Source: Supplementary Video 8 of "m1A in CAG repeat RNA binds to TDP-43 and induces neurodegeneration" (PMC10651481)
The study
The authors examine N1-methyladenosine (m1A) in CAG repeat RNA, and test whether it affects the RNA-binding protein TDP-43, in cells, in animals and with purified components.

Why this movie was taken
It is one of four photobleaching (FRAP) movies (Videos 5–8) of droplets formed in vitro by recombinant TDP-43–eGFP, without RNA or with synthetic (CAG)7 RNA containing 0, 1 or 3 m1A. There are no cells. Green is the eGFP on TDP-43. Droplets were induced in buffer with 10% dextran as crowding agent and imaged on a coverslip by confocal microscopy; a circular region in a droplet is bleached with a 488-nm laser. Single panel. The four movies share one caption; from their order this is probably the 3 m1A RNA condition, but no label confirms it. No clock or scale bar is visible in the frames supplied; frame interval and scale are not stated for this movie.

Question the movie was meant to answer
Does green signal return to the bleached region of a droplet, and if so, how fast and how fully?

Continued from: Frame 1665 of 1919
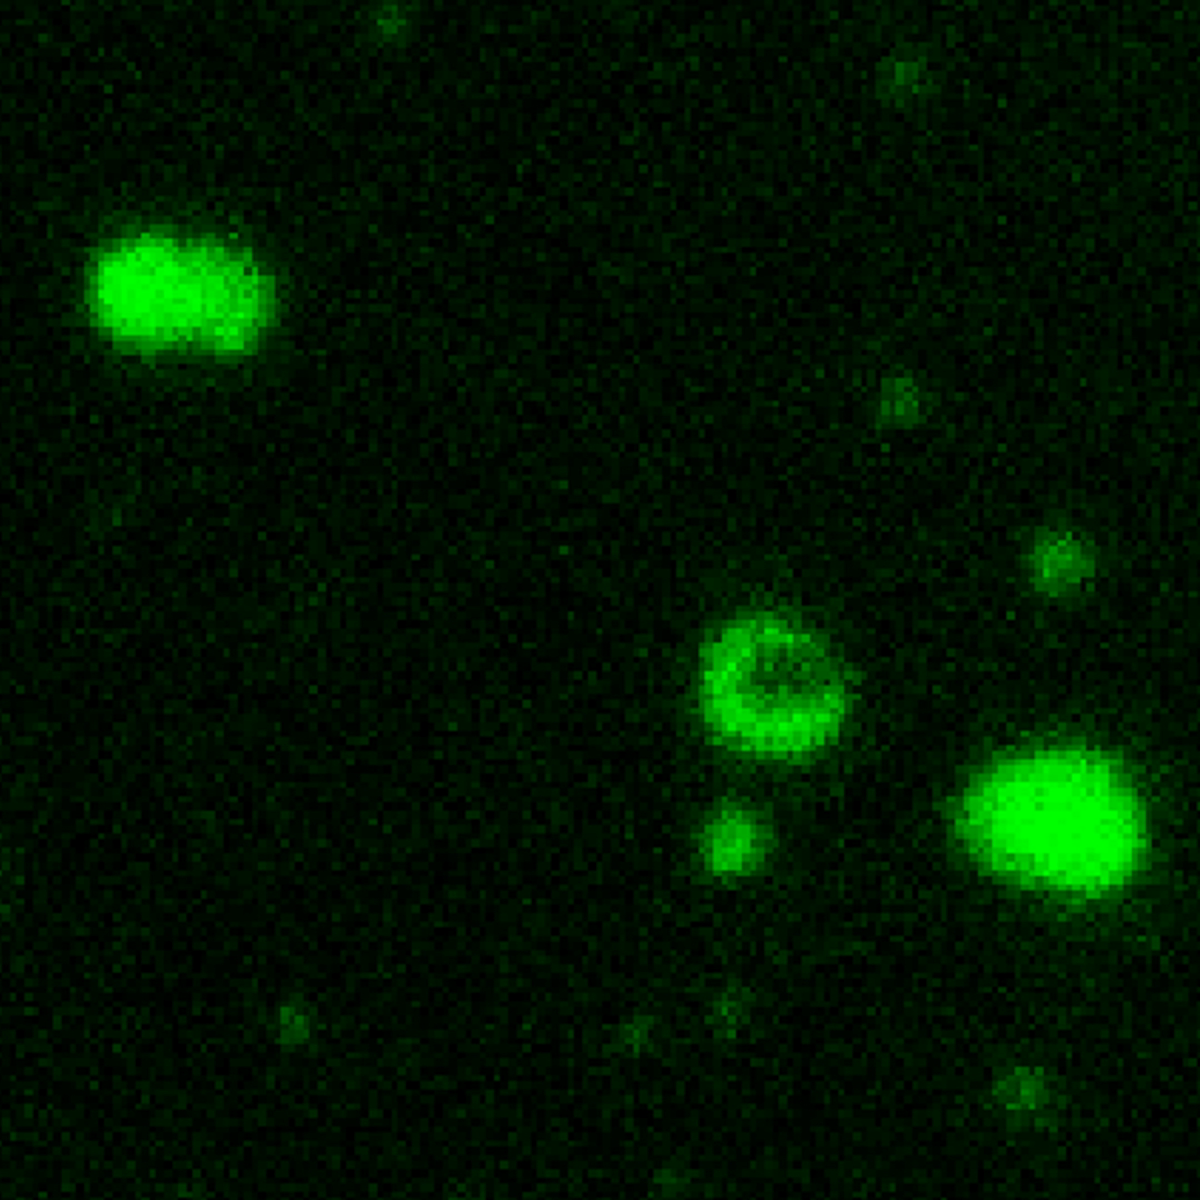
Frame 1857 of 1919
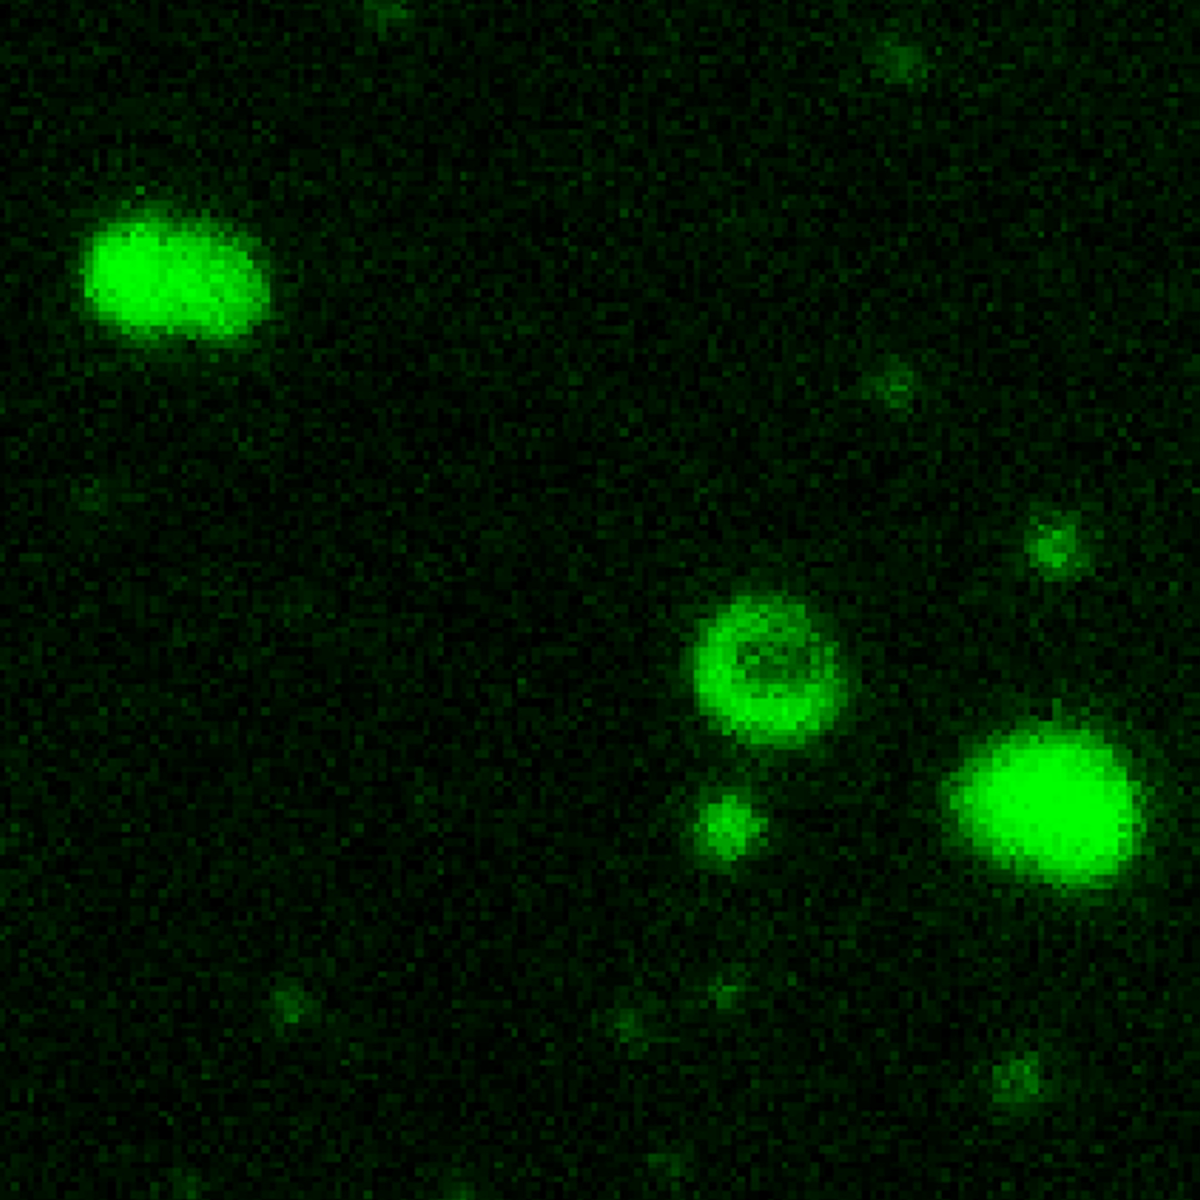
TDP-43 in the central droplet remains incompletely mixed at the last exposure, although a small mobile fraction may be entering the dark core. The core looks smaller, as the thick side of the rim reaches further inward, but the weak side is no brighter and the core still opens toward it. The core is nearly a fifth brighter than at the start of the interval, almost all of it in the final image. Much of this is shared: the small unbleached droplets and the unsaturated edge of the large neighbour also brightened, by roughly a tenth or less, while the large neighbour's centre is too bright in the image to show a gain. What is left, from about 39% to 43% of the thick side's brightness, could be unbleached TDP-43 diffusing in from the rim, but it rests on one exposure.

The off-centre core and weaker side survive, so if this is a bleached spot, recovery is slow and slight. Long-lived TDP-43–TDP-43 or TDP-43–RNA contacts probably hold most of the protein. Without a pre-bleach frame a protein-poor vacuole is not strictly excluded, and one movie cannot show what m1A contributes.

The two-lobed droplet's notch is fainter and its outline slightly shorter, but it is still about one and a half times as long as wide, so it has not clearly relaxed.

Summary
TDP-43–eGFP condenses without cells into protein-rich droplets. In other work, weak contacts between disordered C-terminal domains drive this, chains of N-terminal domains strengthen it [PMC5830921], and RNA bound by the RRM domains tunes it. RNA here is probably triply m1A-modified, but no label confirms it. Bleached eGFP stays dark, so signal returns only as unbleached TDP-43 moves in, which reports how long contacts last.

At frame 1 the central droplet already had a dark, off-centre core at about 32% of the brightness of the thick side of its rim. The core stayed at 30–36% through frame 1089 (57%), and apparent closures around frames 321–385 and 1217–1281 reopened. From 1409 to 1665 (87%) it gained about a fifth while unbleached small droplets did not, and the last five of 30 exposures average 39%. TDP-43 therefore probably exchanges slowly, with a small mobile fraction and most molecules held by long-lived contacts. All droplets dimmed until about frame 600 and then brightened together, probably from focus or detected light. The two-lobed neighbour never rounded up, and no droplets fused. Collective shifts were drift.

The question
Some signal probably returns, but very little. Between the first and last five exposures the core closed roughly a tenth of its gap to the thick side of the rim (32% to 39%), mostly after frame 1409. The brighter look of frame 1857 is partly shared by unbleached droplets; the large neighbour is saturated and cannot serve as a reference. In Videos 5–7 the dim part of the bleached droplet became about three to five times brighter and nearly filled within 16–23 exposures, whereas here the core gained at most a third in 30. This is the least recovery of the four, in line with a commentary on the study, which describes m1A promoting gel-like TDP-43 [PMC11745451]. It is one droplet per condition, with different bleach shapes and unknown exposure intervals, so no rate follows and the effect cannot be assigned to m1A from the movies alone. A vacuole is unlikely, but no pre-bleach frame excludes it.

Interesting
1. The two-lobed droplet stayed about 1.5–1.6 times as long as wide from frame 1 to 1857. It may be arrested fusion of stiff droplets, or pinned by the glass. I am confident of the shape but not the cause. Passivated coverslips, or optical tweezers measuring fusion time with each RNA, would separate these.

2. The central droplet's rim was dimmer than the large neighbours from frame 1. Mobile TDP-43 may have passed through the beam during bleaching, the laser may have spread beyond its target, or this droplet may simply be thinner. My confidence in any one cause is low. Pre-bleach z-stacks and whole-droplet versus partial bleaching would distinguish them.

3. The small droplet beside the central one persisted without visible shrinkage or fusion. Slow exchange through the dilute phase could suppress coarsening, but the movie may be too short; confidence is low. Hours-long imaging of droplet sizes, and mixing droplets carrying two differently labelled TDP-43 proteins, would test this.

